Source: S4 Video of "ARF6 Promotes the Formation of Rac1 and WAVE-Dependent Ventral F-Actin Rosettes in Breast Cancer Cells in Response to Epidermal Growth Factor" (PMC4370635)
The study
The authors use the human breast adenocarcinoma line MDA-MB-231 to test how ARF6 activity, including a fast-cycling (hyperactive) mutant, ARF6T157N, affects the actin cytoskeleton, the cell surface and cell migration.

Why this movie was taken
To follow the mutant ARF6 and an actin-associated protein together in a living cell. The cell is transiently transfected with ARF6T157N-GFP (green, position of the mutant ARF6) and DsRed-cortactin (red, cortactin, an F-actin-binding protein used as a marker of actin assemblies). It sits on cross-linked gelatin and is imaged by confocal spinning-disk microscopy with a 60x objective. There is one two-colour panel; the inset at top right magnifies the boxed region. Images are 4 s apart, and the printed clock runs from 0 to 240 s (61 frames). Scale bar 10 µm.

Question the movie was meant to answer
How are ARF6T157N and cortactin distributed in the cell over time, especially in the boxed region, and how do the two signals relate to each other in space and time?

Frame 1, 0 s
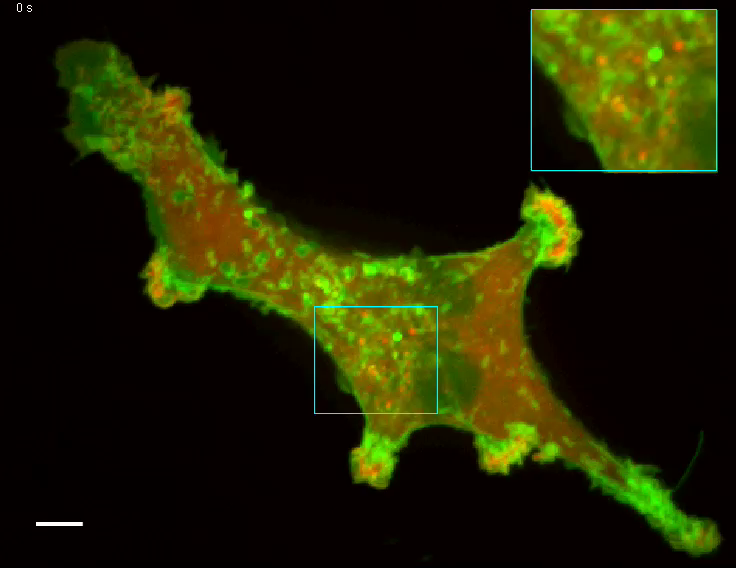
This MDA-MB-231 cell carries two linked systems: ARF6, a GTPase that shuttles membrane between the cell surface and endosomes, and the branched actin that cortactin binds and stabilises. In other cells, GTP-loaded ARF6 recruits lipid-modifying enzymes and promotes Rac-driven actin assembly, so it can couple membrane delivery to protrusion. The T157N mutant exchanges nucleotide quickly but can still hydrolyse GTP, so it keeps cycling rather than locking on. The movie asks whether mutant ARF6 and actin assemblies share sites and timing.

At the start the cell is stretched between several protrusions, with concave edges between them that suggest tension between adhesive ends. ARF6T157N outlines the plasma membrane and its fine spikes, and also marks many puncta and small rings inside, probably endosomes or macropinosomes. Cortactin is diffuse in the cytoplasm but concentrates in the ruffle-like tips, where mutant ARF6 is also rich; folded, stacked membrane there could raise both signals. In the boxed region, cortactin forms small discrete puncta among ARF6-positive structures. Some overlap, but others sit apart, and the brightest ARF6 spot has little cortactin. These puncta could be actin on vesicles, dorsal surface actin or matrix-contacting invadopodia; one still frame cannot say which, or whether either protein arrives first.

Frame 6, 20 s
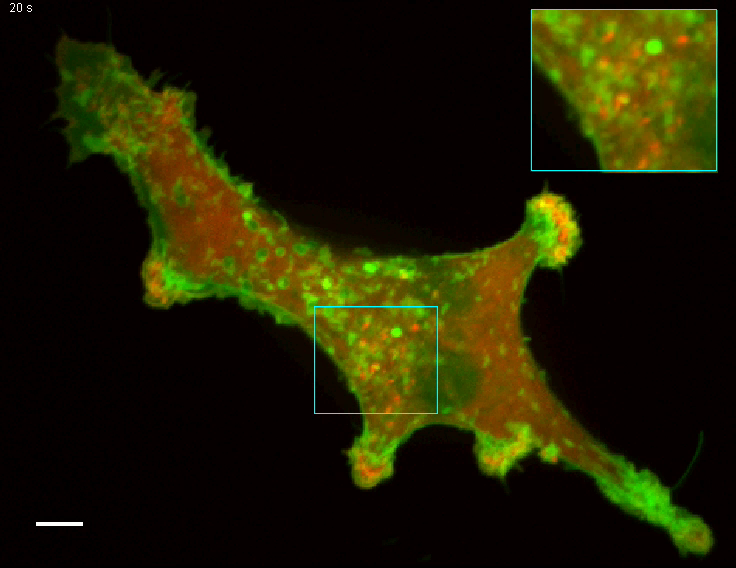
The cell is remodelling its peripheral actin within seconds while its overall adhesive layout holds. Cortactin-rich ruffles at the tips change outline, and the upper-right one keeps a cortactin band just inside an ARF6T157N-rich margin. That is what branched actin turning over behind a folding membrane would produce. At the far upper-left end, the thin lamella becomes more angular and bears fine ARF6-positive spikes, perhaps filopodia or retraction fibres. None of the major protrusions visibly detaches.

In the boxed region, cortactin puncta stand out more clearly from about 12 s, with some touching or overlapping ARF6 structures. This could be new actin assembly, but a small focus change could also sharpen them. The brightest ARF6 compartment stays nearly in place and remains poor in cortactin, so dense mutant ARF6 alone does not predict strong cortactin. Its neighbouring cortactin spot also persists, which suggests a fairly stable assembly rather than a brief burst. Which protein arrives first is still unresolved.

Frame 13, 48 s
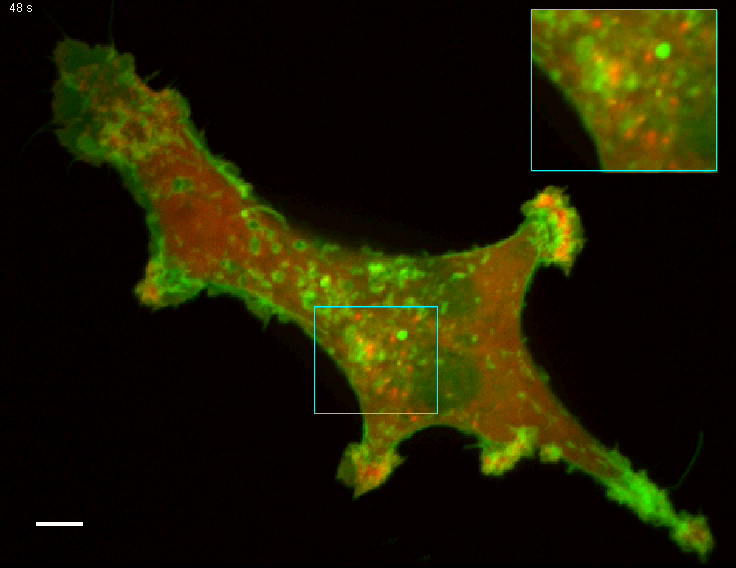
The cell is building a new, larger assembly in the boxed region, where mutant ARF6 and cortactin now gather together. From about 36 s a diffuse patch several micrometres across forms among the small puncta, and by 48 s cortactin is concentrated within it while ARF6T157N spreads more broadly, especially toward the nearby cell edge. Growth over seconds fits a burst of branched actin under folding membrane, either on the dorsal side (a ruffle or an early macropinocytic cup) or on the matrix-facing side; clustering vesicles could look similar in one optical plane. The two signals start to climb within a frame or two of each other and at 48 s still rise and fall together across the patch, so neither can be said to lead.

The brightest ARF6 compartment shifts by only about a micrometre and stays cortactin-poor, so the overlap is specific to certain sites. Many smaller cortactin puncta remain separate from the patch.

At the edge, the protrusion just below the box pushes out a thin ARF6T157N-lined sheet with cortactin concentrated behind it, and the upper-right ruffle keeps refolding, so actin-driven membrane remodelling continues at the tips too.

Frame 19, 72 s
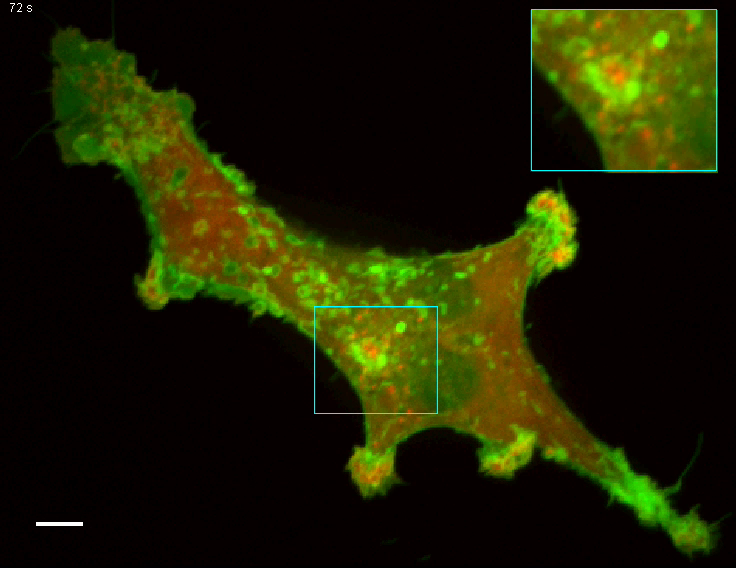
The boxed assembly is organising itself: its loosely mixed patch resolves into a cortactin-rich core partly surrounded by ARF6T157N. From 52 s bright mutant ARF6 lobes flank the core, by 68 s they join below it as a crescent, and at 72 s that crescent lies about 3 µm from the core's centre. The two proteins therefore share a site and a time window but are beginning to occupy adjacent zones. Branched actin may be concentrated at the centre while ARF6-bearing folds or vesicles gather around it. A simple macropinocytic cup, with actin in its rim, now fits less well; a contracting dorsal ruffle or an invadosome-like core remains possible. The bright ARF6 compartment nearby still lacks matching cortactin.

At the protrusion below the box, the thin sheet persists until about 56 s, then is lost by 60 s, leaving a compact, cortactin-rich tip. It probably retracted or folded back into a ruffle. The cortactin band in the upper-right ruffle breaks into separate patches, consistent with local actin turnover rather than loss of the protrusion.

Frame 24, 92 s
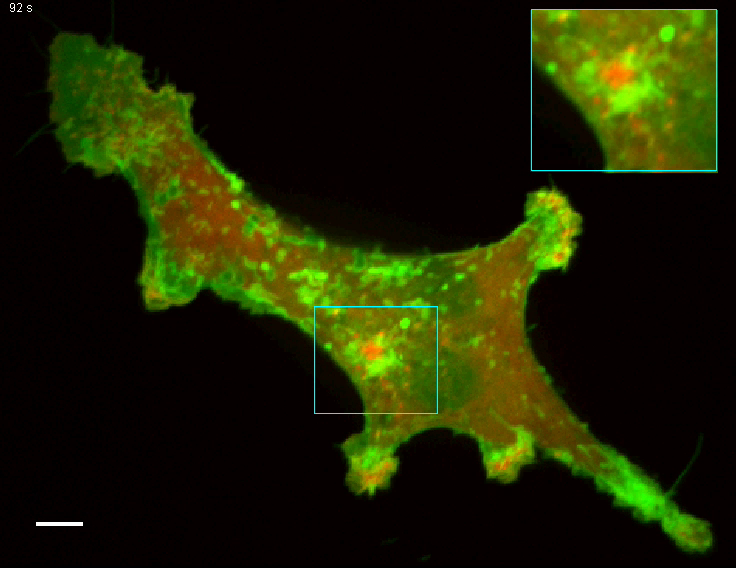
The boxed assembly is consolidating rather than dispersing: its cortactin core grows brighter, denser and rounder between 72 and 92 s, reaching roughly 4.5-5 µm across, while ARF6T157N falls inside the core and builds up around it. The probable cause is continued branched-actin assembly or inward packing of existing actin, with mutant ARF6 on adjoining folds or clustered vesicles. Mutant ARF6 is strongest along the core's lower and right sides, with weaker lobes to the left and above, so it forms a broken, lopsided ring. A core lasting tens of seconds weakens the idea of a single vesicle's brief actin coat, but a contracting dorsal ruffle and an invadosome-like structure both remain possible. The neighbouring ARF6 compartment drifts slightly and remains cortactin-poor.

At the edge, the small protrusion on the cell's left flank spreads from a compact, cortactin-rich tip into a broader ARF6-lined lamella. The protrusion below the box grows an ARF6-rich side lobe, with cortactin still in the tip body. Local membrane extension therefore continues without visible translocation of the cell.

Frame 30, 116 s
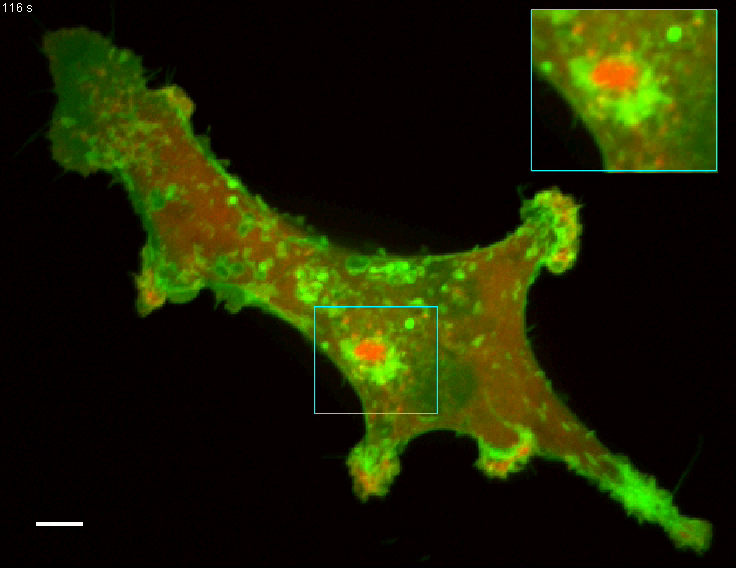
The boxed assembly is still recruiting cortactin, so its core both intensifies and widens, from roughly 4.5 µm to about 7 µm along its long axis, most clearly from 104 s. Its half-maximum area grows by about two-thirds, which suggests continued branched-actin assembly and weakens simple inward packing or a contracting dorsal ruffle. ARF6T157N leaves the core and stays strong on its left, lower and right sides, weakest above, so the two signals now oppose each other pixel by pixel. The collar could be membrane folds or endosomes crowded beside a dense actin network. In separate TIRF recordings of ARF6T157N-expressing cells of this line, cortactin rosettes of this size form and widen at the matrix-facing surface within minutes. A ventral rosette is therefore the best fit, though this single plane cannot place the structure in depth.

A second site starts just above and to the right of the box: from 100-108 s a small cortactin spot and a mutant ARF6 patch appear there together, overlapping.

At the upper-right tip, spiky extensions form around 100-104 s and largely withdraw by 116 s, leaving cortactin along the outer margin. The protrusion below the box likewise extends and loses a side lobe, and the left-flank lamella narrows again, so edge advances remain reversible.

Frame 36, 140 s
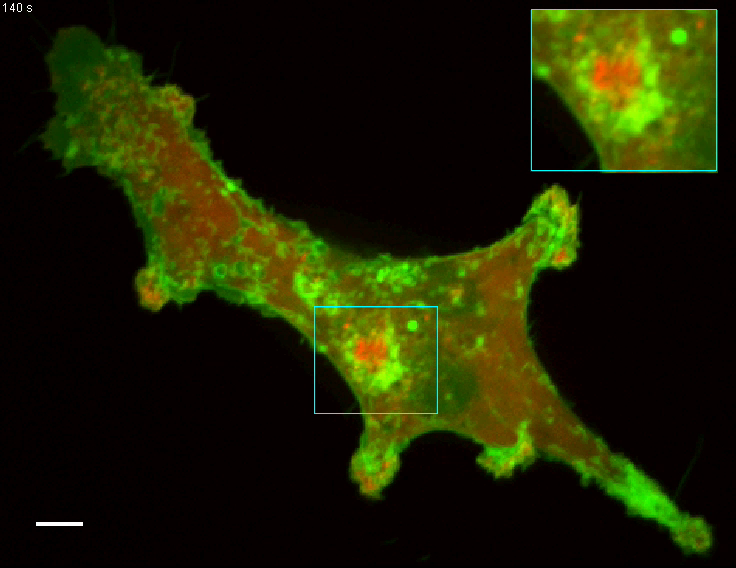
The boxed assembly is spreading: its cortactin core stops brightening but widens into a ragged patch about 8 µm long, with half-maximum area rising by roughly half between 116 and 140 s. Central cortactin falls only a few percent relative to the cytoplasm, so redistribution with continued branched-actin assembly at the flanks explains the ragged look better than net disassembly. A change of focal plane could add to it.

ARF6T157N moves outward with it. It stays strong below the core and, from about 128 s, extends farther up the right side, and the collar's lower and right arcs come to lie about 5-6 µm from the core's centre instead of 4.5. Mutant ARF6 is now at its most excluded from the actin, so the border and the core expand as one structure. This does not show which one pushes the other.

At the second site, cortactin and mutant ARF6 both keep strengthening in the same small spot, an overlapping stage like the one the boxed assembly passed through at 48 s.

Elsewhere, the upper-right ruffle's cortactin band shrinks mostly to a patch at its lower outer corner, the ruffle at the lower middle edge loses cortactin but keeps ARF6, and the far upper-left lamella becomes notched as its upper lobe pulls in slightly and its lower lobe pushes out.

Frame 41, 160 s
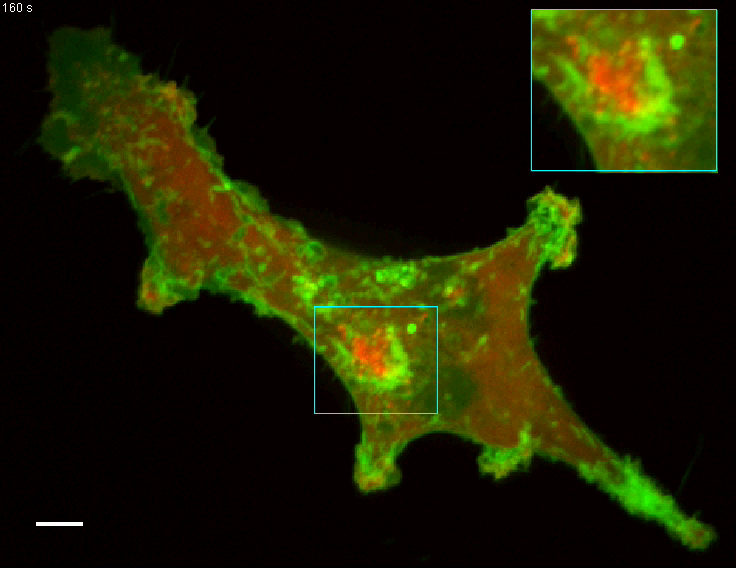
The boxed assembly keeps spreading and changes shape. Cortactin remains concentrated in a patchy core that lengthens to about 11 µm and reaches down and to the right by 152-160 s, into part of the area that mutant ARF6 dominated at 140 s. ARF6T157N meanwhile resolves from a thick lower mass into narrower bands, with a straight arm up the right side by 144-148 s and another on the left by 156-160 s. The resulting U-shaped collar is open above, and its lower-right part lies slightly farther out. Continued branched-actin assembly may be pushing ARF6-bearing folds or tubules outward, or membrane may be redistributing around it. Either fits a sustained actin domain bordered by mutant ARF6 better than a vesicle coat.

At the second site the two proteins begin to separate: from about 148 s mutant ARF6 falls at the spot's centre and rises around it as lobes, while cortactin stays in the middle. Co-assembly followed by sorting into core and border has now been seen twice.

At the upper-right tip, the ruffle opens into an ARF6-lined mesh with dark gaps while cortactin sits in patches along the outer margin, probably cup-like folding. The tip below the box loses cortactin and draws back slightly, so individual protrusions remodel independently.

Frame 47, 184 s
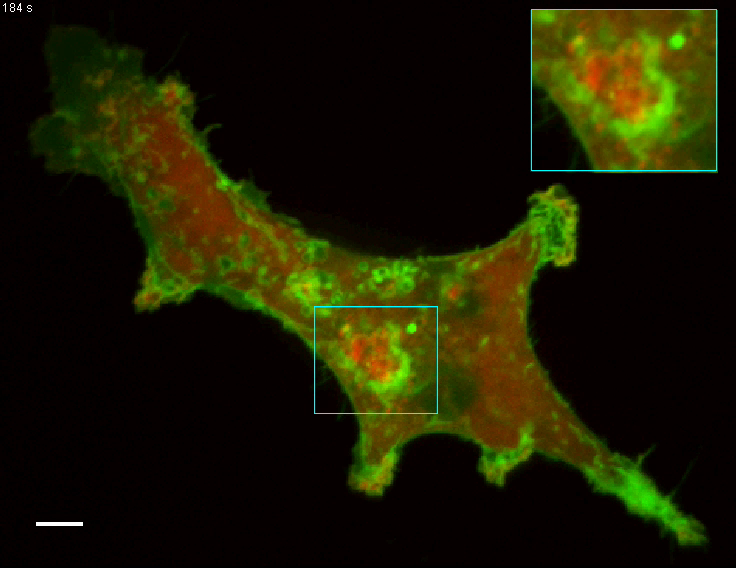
The boxed assembly is loosening inside while its membrane border becomes better defined. From about 168 s the cortactin core dims and turns granular without shrinking much, by about a fifth relative to the cytoplasm at 184 s, and by 180-184 s small ARF6T157N puncta lie among its patches. Net loss of branched actin, with vesicles or folds moving into the gaps, is likely, though a focal shift could contribute. Uniform bleaching would have dimmed the cytoplasm equally. The collar's right and lower sides merge into a smoother crescent that no longer moves outward, while its left arm breaks into diffuse puncta. Mutant ARF6 therefore still mainly borders the actin, but the separation is no longer strict.

At the second site, the cortactin spot becomes more compact by 176 s and the mutant ARF6 that shared its centre clears, leaving a surround of lobes. A third site begins just above the box's upper-left corner, where cortactin rises from about 168 s inside a bright ARF6 cluster, so the two again start together. ARF6-positive compartments above the box resolve into rings with dark lumens, probably endosomes or macropinosomes swelling or separating.

The upper-right ruffle keeps its ARF6-lined mesh as cortactin thins toward its outer rim. The lower-right tail tip draws back slightly and loses cortactin, while the far upper-left lamella spreads a little.

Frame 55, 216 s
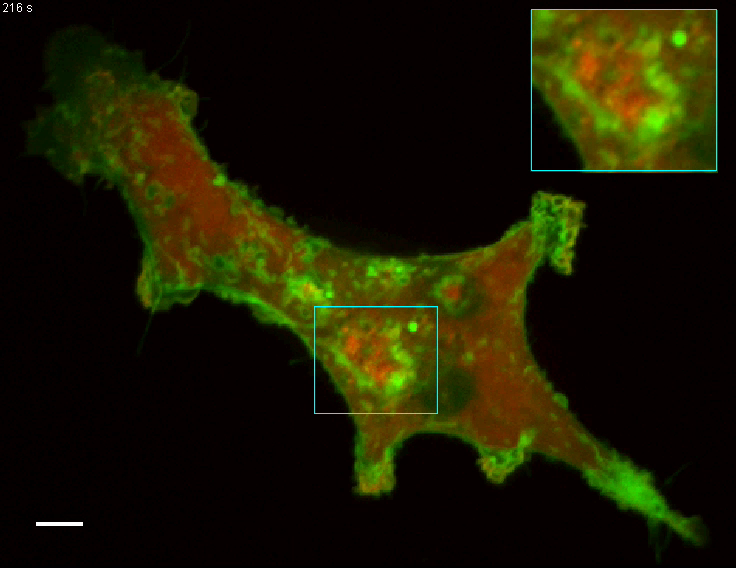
The cell now shows its core-and-border arrangement clearly at a second site, while the boxed assembly continues to loosen. Just above and to the right of the box, the compact cortactin spot persists and mutant ARF6, now gone from its centre, strengthens by 204-216 s into a C-shaped border about 5-6 µm across, open on the side facing the bulk cytoplasm. Because both proteins appeared in this spot together about 100 s earlier, the border is better explained by ARF6 leaving a mixed patch than by late recruitment. At the third site the two signals still overlap.

In the boxed assembly, cortactin separates into dimmer patches with gaps, probably through net branched-actin loss. The smooth ARF6 crescent breaks into lobes on the right from about 204 s, while a straighter band consolidates on the lower left by 212-216 s, so the border is rebuilt rather than simply lost.

The upper-right ruffle pushes out transient loops and corners, then broadens into an ARF6-lined mesh with cortactin overlapping along its outer folds. At the left-flank tip, a thin ARF6-lined sheet spreads, and a fine process about 9 µm long enters view at 192 s and then keeps its end in place. It reaches beyond any earlier tip position seen here, so it is more likely a filopodium or a strand swinging into focus than a fibre left by retraction.

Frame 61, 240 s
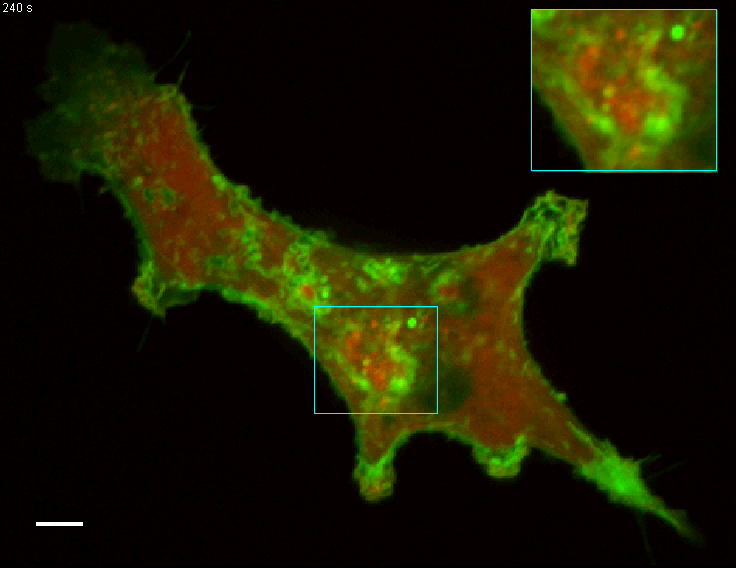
The cell sustains its actin-core and ARF6-border organisation to the end of the movie, while individual sites mature and fade on their own schedules. In the boxed assembly, cortactin gathers mainly into a lower patch as its upper-left part dims. ARF6T157N bends into a hooked band on the right, its lower-left band thins, and small ARF6 puncta remain among the actin, so this border keeps being rebuilt and the two signals are no longer clearly opposed.

At the second site, the cortactin spot elongates and dims by 240 s and its ARF6 border becomes patchy, so that arrangement was transient. At the third site, the mixed bright spot resolves from about 228 s: mutant ARF6 drops sharply at the centre and rises around it, leaving a round cortactin core. All three sites therefore pass from overlap to core and border, taking tens of seconds. The order of arrival stays unresolved, but the order of organisation repeats. Whether ARF6 cycling drives it needs a control.

The upper-right ruffle makes a loop near 224 s, then refolds. The lower-right tail thins and its ARF6-rich swelling shifts toward the cell body, suggesting slow retraction.

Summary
This cell runs two neighbouring systems, ARF6T157N-bearing membrane and cortactin-marked actin, which assemble together at interior sites and then sort apart. At 0 s both are rich in the ruffled tips, and the boxed region holds only small cortactin puncta among ARF6 structures. From about 36 s a mixed patch forms there. By 72 s it has a cortactin core beside an ARF6 crescent, and by 116 s the core is bright and about 7 µm long. From 116 to about 160 s the core spreads to about 11 µm while ARF6 sharpens into a U-shaped border farther out. From about 168 s cortactin dims and turns granular, and by 240 s the border is broken, but the domain persists. Smaller sites start at about 104 s and 168 s and repeat the sequence, separating from about 148 s and 228 s. Branched-actin assembly and turnover beside folded or vesicular membrane probably underlies this. The tips meanwhile refold continually, with no clear translocation of the cell body.

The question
ARF6T157N marks the cell edge, ruffles, puncta and ring-like compartments, whereas cortactin is diffuse but concentrates in tips, small puncta and the boxed core. The movie answers the spatial part clearly, and the answer changes with time. In the box the signals overlap at first (pixel correlation about +0.4 at 48 s), become opposed as ARF6 borders the core (about -0.6 at 128-144 s) and intermix again by 240 s. In the upper-right ruffle they stay positively correlated. Timing is answered partly: both signals rise within a frame or two of each other in the box, and likewise at the second site, so neither demonstrably leads, but overlap precedes segregation at all three sites. A ventral rosette is the best fit, because TIRF recordings of ARF6T157N-expressing cells of this line show cortactin clusters that widen into rings and break up over minutes. Podosome rosettes in Src-transformed fibroblasts can be similar in size but last a median of about 200 min (PMC5765046). Depth in this cell, matrix degradation and causation are not shown.

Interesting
1. The boxed domain spreads and then stalls. Its ARF6 border moves outward by about 3 µm between 72 and 152 s, roughly 2 µm/min, then holds. Expanding actin may displace membrane, or a wave-like front may move ARF6. The movement is fairly certain, the mechanism is not. Fast z-stacks with a membrane dye, and Arp2/3 inhibition, would test it.

2. The two ends of the cell behave oppositely. The far upper-left lamella's lower lobe advances by about 5-6 µm, while the lower-right tail thins and draws back by about 4-5 µm, mostly after 160 s, hinting at front-rear polarity. Confidence is moderate, since four minutes cannot show migration. Longer tracking with an adhesion marker would test it.

3. The upper-right ruffle changes from a cortactin band at 0 s to an ARF6-lined mesh with dark gaps by 184-240 s. Its brightest cortactin falls from about 1.8 to 0.9 times the cytoplasmic level, while its area and relative ARF6 hold. DsRed bleaching alone, about a quarter in the cytoplasm, cannot explain that. Folding membrane may outlast its actin and form macropinocytic cups. Confidence is good for the loss and low for uptake. Fluorescent dextran and an independent F-actin probe, compared with wild-type ARF6, would test this.

